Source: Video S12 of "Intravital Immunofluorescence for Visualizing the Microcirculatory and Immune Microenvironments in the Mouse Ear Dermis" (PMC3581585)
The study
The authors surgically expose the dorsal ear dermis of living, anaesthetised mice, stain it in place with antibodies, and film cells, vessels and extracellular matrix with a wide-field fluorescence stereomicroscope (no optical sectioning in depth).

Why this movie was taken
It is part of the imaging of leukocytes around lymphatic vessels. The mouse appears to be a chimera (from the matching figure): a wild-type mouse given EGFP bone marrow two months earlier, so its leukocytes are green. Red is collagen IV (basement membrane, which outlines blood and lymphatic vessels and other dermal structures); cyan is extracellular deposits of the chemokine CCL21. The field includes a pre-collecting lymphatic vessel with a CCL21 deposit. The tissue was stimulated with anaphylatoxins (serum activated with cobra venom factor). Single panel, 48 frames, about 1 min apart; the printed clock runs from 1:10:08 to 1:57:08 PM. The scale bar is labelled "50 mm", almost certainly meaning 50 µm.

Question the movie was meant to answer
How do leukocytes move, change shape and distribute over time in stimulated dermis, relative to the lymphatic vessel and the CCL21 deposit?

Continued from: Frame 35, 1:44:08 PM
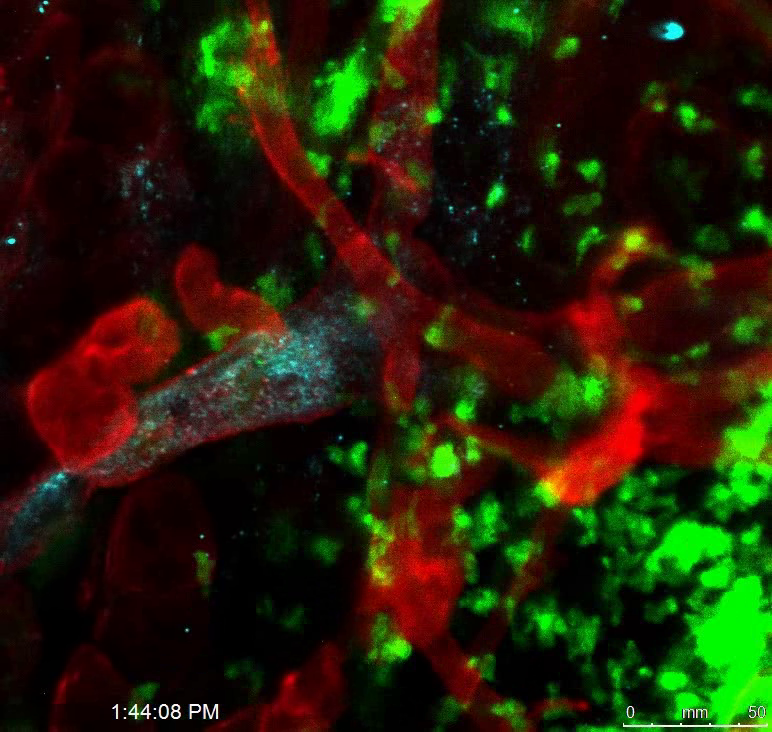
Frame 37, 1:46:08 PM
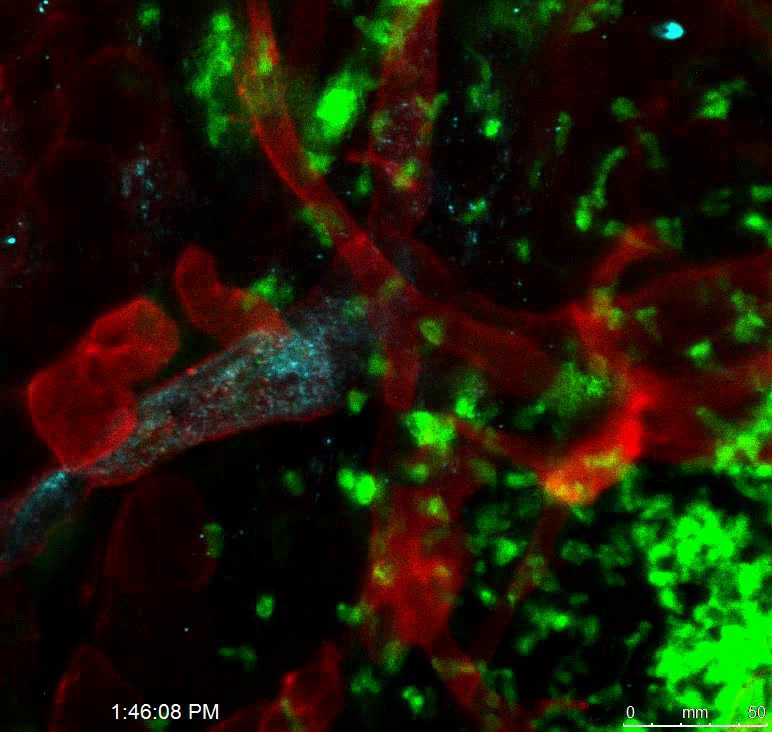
The main leukocyte aggregate is changing from two compact centres into one open network. Within a minute its upper island frays and sends strands toward the lower mass. By the second minute the two are joined, with small gaps throughout and a nearly cell-free zone still beside them. The separate centres I described were therefore short-lived, probably because attachments and local attractant sources keep shifting.

At the node, EGFP cells that were mostly at its lower tip now overlap much of its lower face, and a few cells bridge from its edge toward the cluster. They probably crawl over or within the wall, though direction across it is unresolved.

Below the pre-collector, one cell advances about 19 µm in two minutes, stretching and then rounding up just outside the CCL21-rich end, and neighbours move the same way. CCL21 guidance is possible, but another cell crosses the side tube away from the deposit, and no entry is seen.

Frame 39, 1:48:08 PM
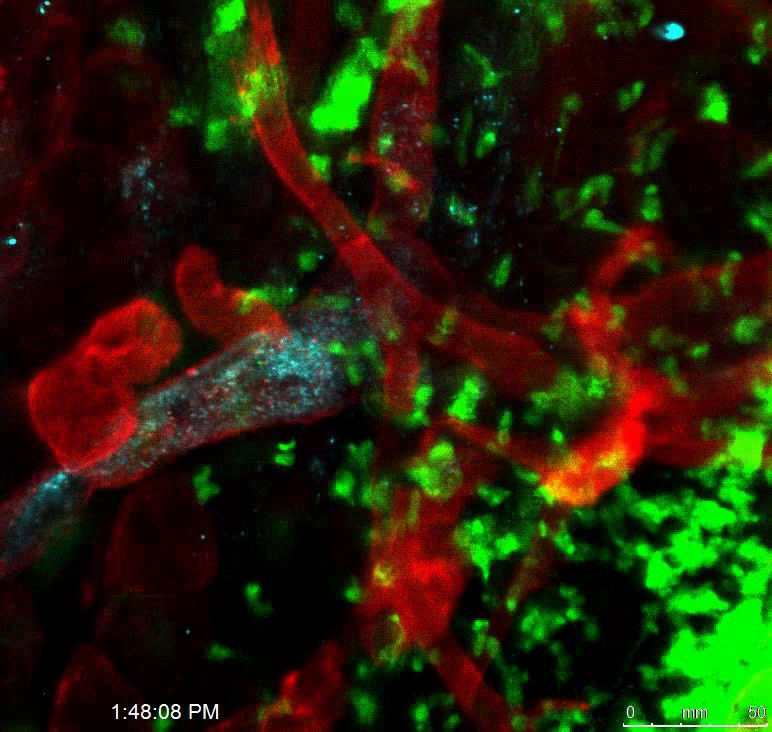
The main leukocyte aggregate is separating again, so the open network was another brief arrangement. Its upper part breaks into distinct clumps within a minute; several then lie under the vascular node, narrowing the gap there, while the lower mass becomes denser. Small bodies beside the slender collagen IV branch gather into a new aggregate about 25 µm across, as the clump at the collagen IV-lined tip breaks up. Adhesion is probably being lost at one centre while forming at another.

At the pre-collector, the cell just outside the CCL21-rich end probably crawls on about 18 µm in two minutes and now overlaps the deposit's margin. Below the vessel, another advances roughly 20 µm toward the wall and a third about 10 µm, first rounding up and then bending. This renewed approach makes CCL21 guidance more plausible, but two neighbours barely move, the wall-directed cells are not heading for the densest CCL21, and overlap cannot show entry.

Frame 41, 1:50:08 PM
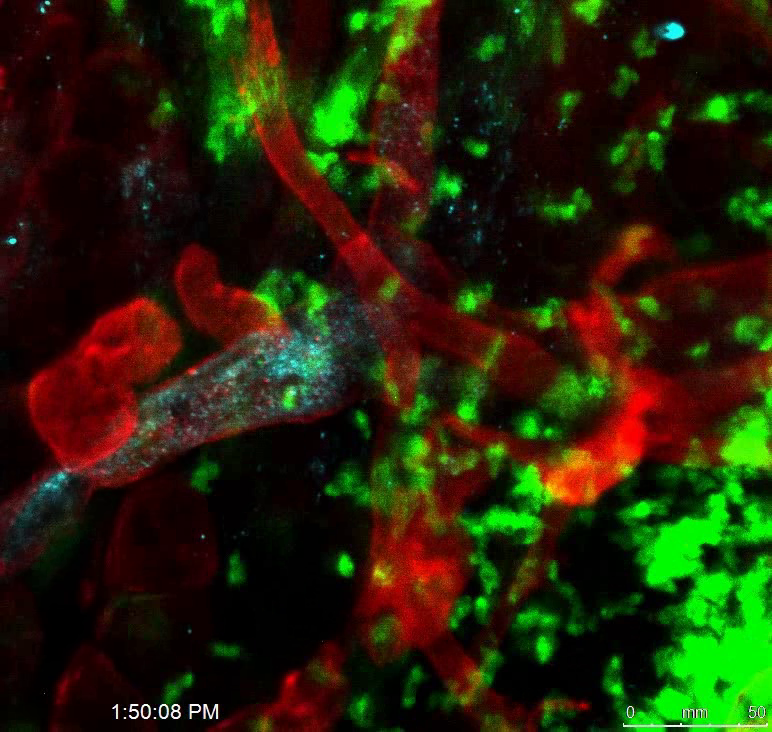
Leukocytes now reach the CCL21 deposit from several sides, the strongest sign so far of interest in it. The cell that overlapped its margin moves onto the CCL21-rich stretch as a bright body at 1:49 and is dimmer there by 1:50. Below the pre-collector, another moves about 19 µm in two minutes, first to the wall and then over the CCL21-rich stretch, completing a nearly straight approach. Of the cells farther back, one advances about 9 µm and the one at the rounded body's edge only about 4 µm. On the opposite side, several EGFP bodies gather within the last minute where the side tube meets the vessel. This qualifies my earlier view that no influx develops. CCL21 guidance is more plausible, but other cells barely move, local attraction between leukocytes could explain the gathering, and overlap cannot separate entry from crawling across the wall.

The main cluster compacts again: scattered clumps fuse within a minute into an island about 30 µm long, and the gap beneath the node reopens. The aggregate beside the slender branch breaks into chains, while a bar of cells forms nearer the node, so the aggregates remain short-lived, probably as local attraction and adhesion shift.

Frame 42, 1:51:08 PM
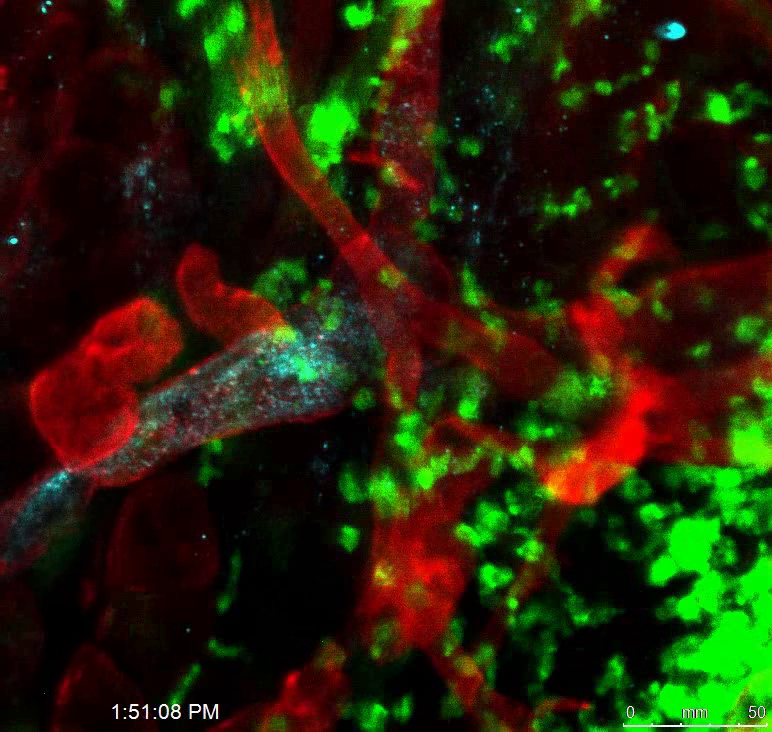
One leukocyte now lies brightly on the densest part of the CCL21 deposit. It may be the cell that crossed from below, now about 11 µm farther along after a fast crawl for one minute, or the dimmer cell already there, shifting a little and coming into focus. A course toward the strongest CCL21 would fit guidance, but the cell could be on, under or inside the wall. The group gathered beside the side tube dims and rearranges into a loose ring of small bodies, while one body separates and lies at the side tube's base, still on the deposit's edge. Below the vessel, one cell stretches until it touches the wall, while those farther back elongate with little advance, so shape change and travel are only loosely coupled.

In the main cluster, the island loses its strands and tightens into a compact body as smaller clumps separate around it. The bar near the node breaks into several rounded cells within the same minute, again suggesting weak, quickly reversible adhesion.

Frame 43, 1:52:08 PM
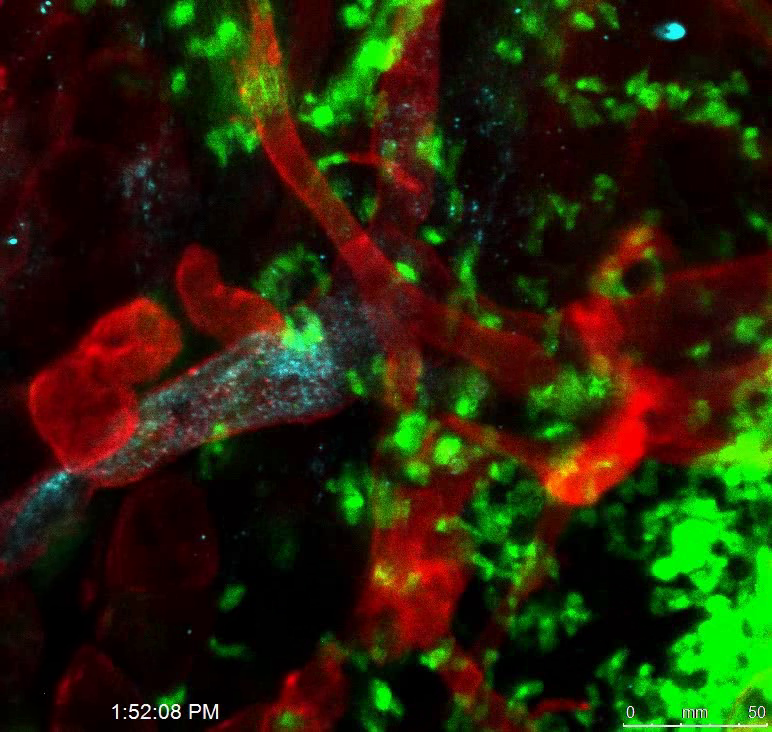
The leukocyte on the densest CCL21 does not stay there. Within one minute its EGFP body disappears from that spot, and a brighter patch appears about 15 µm away, where the side tube meets the pre-collector. The cell probably crawled back and joined others there, though a change of depth is possible. The new position is still on the deposit's edge, so guidance to the very densest CCL21 looks less likely, and entry remains unseen. Beside the side tube, the ring of cells persists around a clearer dark centre, about 25 µm across, perhaps skirting an unlabelled obstacle. Below the vessel, the stretched cell's leading part advances about 5 µm and now lies bright on the collagen IV-lined wall, with a dimmer tail still outside, as expected of a cell beginning to cross over, under or through it.

Elsewhere, leukocytes shift from clumps into chains. The compact patch beside the oblique vessel gives way to a string along the neighbouring broad tube, and scattered cells above the cluster align in a row about 70 µm long, suggesting shared tracks or contacts. Near the node, rounded cells become a thin-stranded network, while the main island stays compact, so adhesion probably persists longer there.

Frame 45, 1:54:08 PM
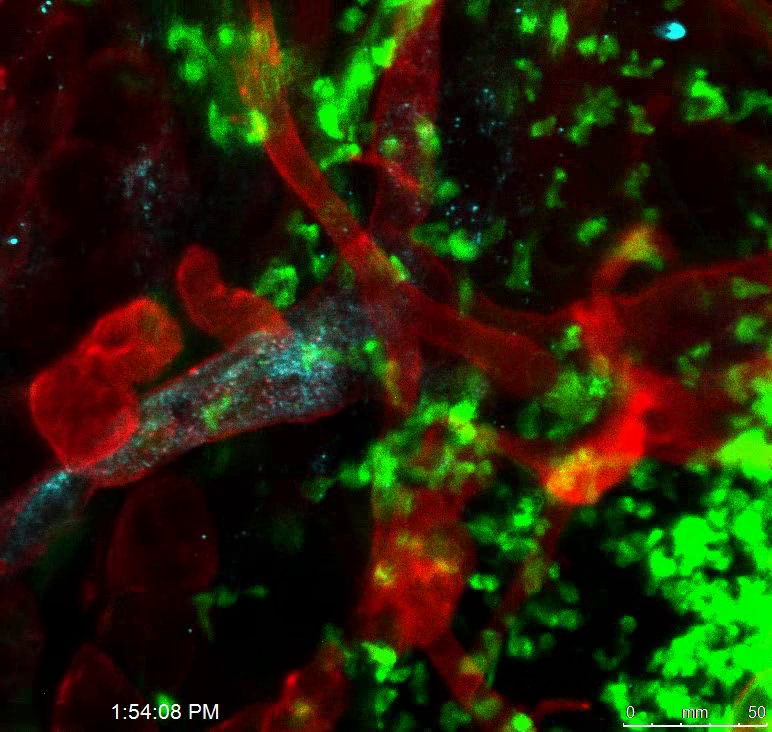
Leukocytes are crossing the pre-collector's outline without a collective move toward the densest CCL21. The EGFP cell that had been touching the lower wall shifts inward by roughly 8 µm in two minutes and now lies, elongated, wholly within the vessel's outline, as EGFP just outside the wall fades. It had come along the rounded body's edge, so the whole cell has passed the wall line. This is the best candidate yet for entry, though crawling over or under the wall would look the same. The bright patch at the side tube shrinks within a minute; a dim body then overlaps the densest CCL21, perhaps one cell returning. The ring beside the side tube contracts to about 14 µm, with a small dark centre left, so a fixed obstacle there now seems unlikely.

In the main cluster, the island first splits into several bodies, then rejoins the lower mass as a porous network, while small cells spread beneath the node. My suggestion that adhesion lasts longer in that island therefore fails. The row above the cluster also breaks into clumps, and the network near the slender branch into separate cells. Meanwhile, rounded cells link across the broad collagen IV-lined structure, so local contacts are probably still turning over within minutes.

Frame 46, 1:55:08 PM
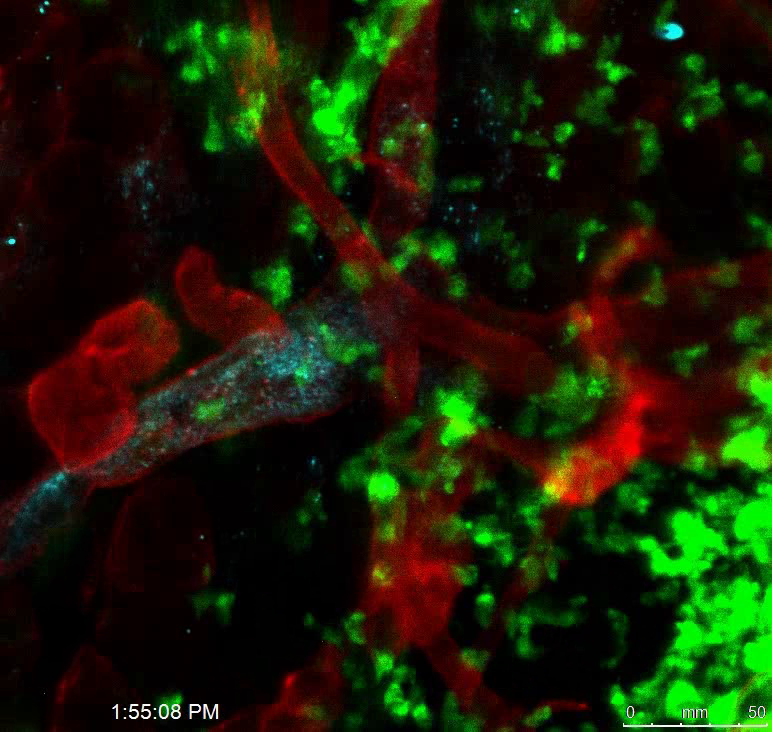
The leukocyte on the pre-collector pauses inside the vessel's outline: the elongated EGFP cell rounds up within one minute and shifts only a few micrometres. It has not slipped back out, but without further progress, entry is no better supported than crawling over or under the wall. At the CCL21-rich end, a small body is again distinct on the densest deposit, while a broader EGFP patch stretches across the margin toward the vessel junction, probably two or more cells overlapping. The ring beside the side tube closes into a compact clump without advancing on the deposit, so the gathering there is probably driven by the cells' attraction to one another.

Elsewhere, contacts keep turning over. The links across the broad collagen IV-lined structure resolve into a compact clump and a bright round cell. The main cluster's upper island pulls partly away from the lower mass and curls an arm around a small gap, while dim cells string out from it toward the node. In the nearly cell-free space, rounded cells become thin and curved, probably re-polarising to crawl. At the node, EGFP concentrates at one edge, consistent with cells shifting along its wall.

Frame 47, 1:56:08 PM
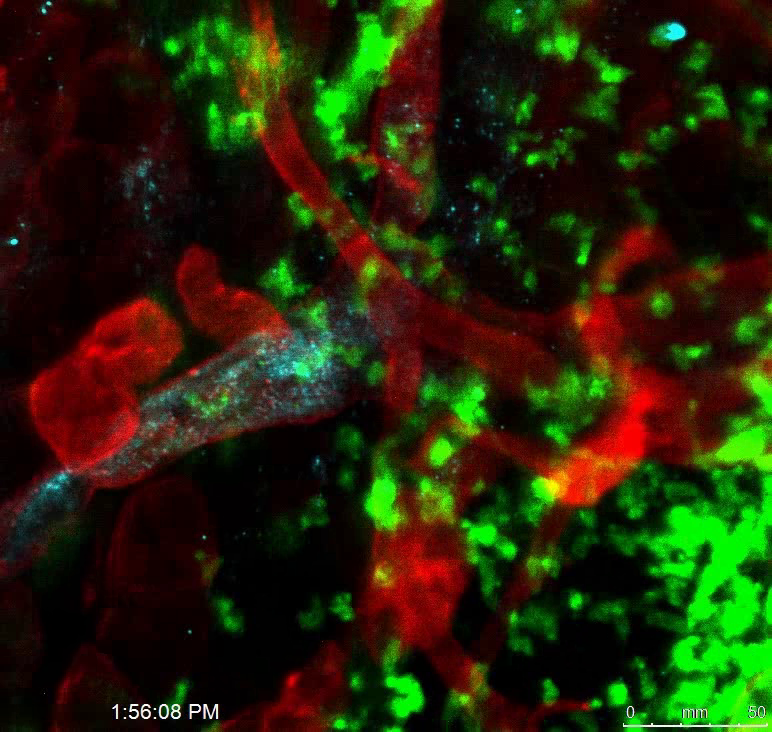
The main leukocyte aggregate is joining up again: within one minute the curled arm disappears and the upper island merges with the lower mass into a dense, perforated network. Dimmer cells fill more of the space toward the vascular node, so local gathering and outward spread continue together. At the node, EGFP that was diffuse over the lower tip becomes a bright body protruding beyond its edge, consistent with a cell crawling off the wall or out from beneath it.

At the pre-collector, the rounded cell gives way to dimmer, patchy EGFP within the same outline. It may be flattening, extending processes or changing depth, so entry remains unproven. The body on the densest CCL21 stays in place, while the broad patch at the margin resolves into separate bodies, supporting my reading of several overlapping cells. One cell below the vessel shifts about 5 µm away, again arguing against a collective response to CCL21.

Beside the broad tube above the junction, clumped leukocytes form a streak along the wall, probably using it as a track.

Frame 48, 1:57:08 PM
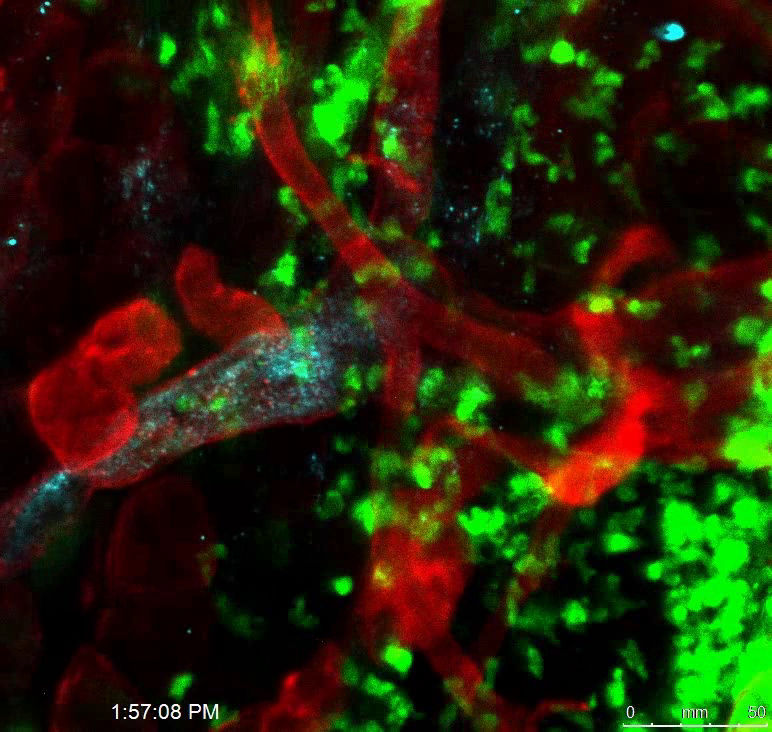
The main leukocyte network is breaking up again: within one minute it becomes rounded clumps with a sharper edge, while separate cells, some spindle-shaped, now occupy part of the nearly cell-free space. The bright EGFP body at the node's lower tip gives way to one about 9 µm away, next to a tightening clump. This supports a cell crawling off the wall or out from beneath it. Beside the broad tube, the streak draws into a compact clump, so that alignment was brief. An EGFP body also appears across the looped tube's base, perhaps a cell crossing the wall or changing depth.

At the pre-collector, the patchy EGFP resolves into two small spots, while the body on the densest CCL21 stays put, with another EGFP body between it and the side tube's base. Below the vessel, one cell rounds up and moves about 7 µm upward.

The movie ends with leukocytes highly motile and aggregates turning over within minutes. More of them overlap the lymphatic than at the start, but most of the field has filled as well. A few reached the pre-collector by sustained approaches; lymphatic entry was not clearly shown.

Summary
In stimulated ear dermis, recruited leukocytes crawl through a nearly fixed collagen IV scaffold of vessels, while a CCL21 deposit stays on one stretch of the pre-collecting lymphatic. At 1:10 PM, EGFP cells crowd the interstitium on the side away from the deposit. From 1:16 to 1:19, elongated cells leave in a loose file at 6–8 µm/min, a speed that fits amoeboid crawling; by 1:25 the file becomes a scatter. EGFP outside the crowded region rises from about 2% to 19% of the area by 1:57, and the crowded region loses none of its cover. Simple dispersal would have thinned it, so new arrivals must contribute. In the same study's unstimulated movie only scattered EGFP cells appear over four hours.

Aggregates split, join and compact within 1–3 minutes, probably through local attractants and weak adhesion. Cells also follow vessel walls. At 1:24–1:30 one passes across the branch marked by the authors' arrow and reaches the CCL21-rich end. Two cells approach steadily from below: one crosses the pre-collector's outline at 1:49–1:50. The other follows a rounded body's edge for about 70 µm from 1:40 and lies within the outline by 1:54.

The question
The movie answers it partly. It clearly shows movement, shape change and redistribution: leukocytes elongate, bend, round up and re-polarise within minutes, and spread from one crowded side (1:10) across most of the vessel-rich field (1:42, 1:57). For the lymphatic and CCL21, the answer is weaker. Cells overlap the deposit or its margin at 1:30, 1:34–1:36 and 1:49–1:57. Cells below the pre-collector drift toward it on average, by roughly 1–2 µm/min after 1:26, so the bias is not zero. But paths there are mixed, and the field as a whole drifts away from the crowded side, which is also toward the lymphatic. By 1:57 EGFP cover over the lymphatic is similar to that over other filled tissue. Guidance is therefore possible but cannot be separated from spreading, and without depth sectioning, entry cannot be told from crossing above or below.

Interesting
1. Aggregates form and dissolve within minutes, as at 1:42–1:48, and small rings contract into clumps, while the main cluster persists. This could be neutrophil swarming, which elsewhere is organised by LTB4 from the clustering cells [PMC7372224]. The turnover is clear; the mechanism and cell type are guesses. Test with Ly6G labelling and LTB4-receptor or integrin blockade.

2. EGFP cells accumulate beside the oblique vessel, mainly between 1:30 and 1:38, and over the broad collagen IV-lined structure from 1:40. These could be extravasation hotspots or perivascular chemokine niches. I am fairly confident of the accumulation, but not of its source. Test by labelling blood leukocytes intravenously and imaging in three dimensions.

3. Leukocytes touch the CCL21 deposit but usually leave it within minutes, and tissue beyond the pre-collector stays almost empty. If most are neutrophils, weak attraction would not be surprising: their exit from infected mouse skin through lymphatics needs CD11b and CXCR4 but not CCR7 [PMC4479041]. The empty tissue may simply lie far from their source. Confidence is low. Test by tracking cells in optical sections with Ly6G and a lymphatic marker, with CCR7 or CXCR4 blockade, and by placing the stimulus on the opposite side.

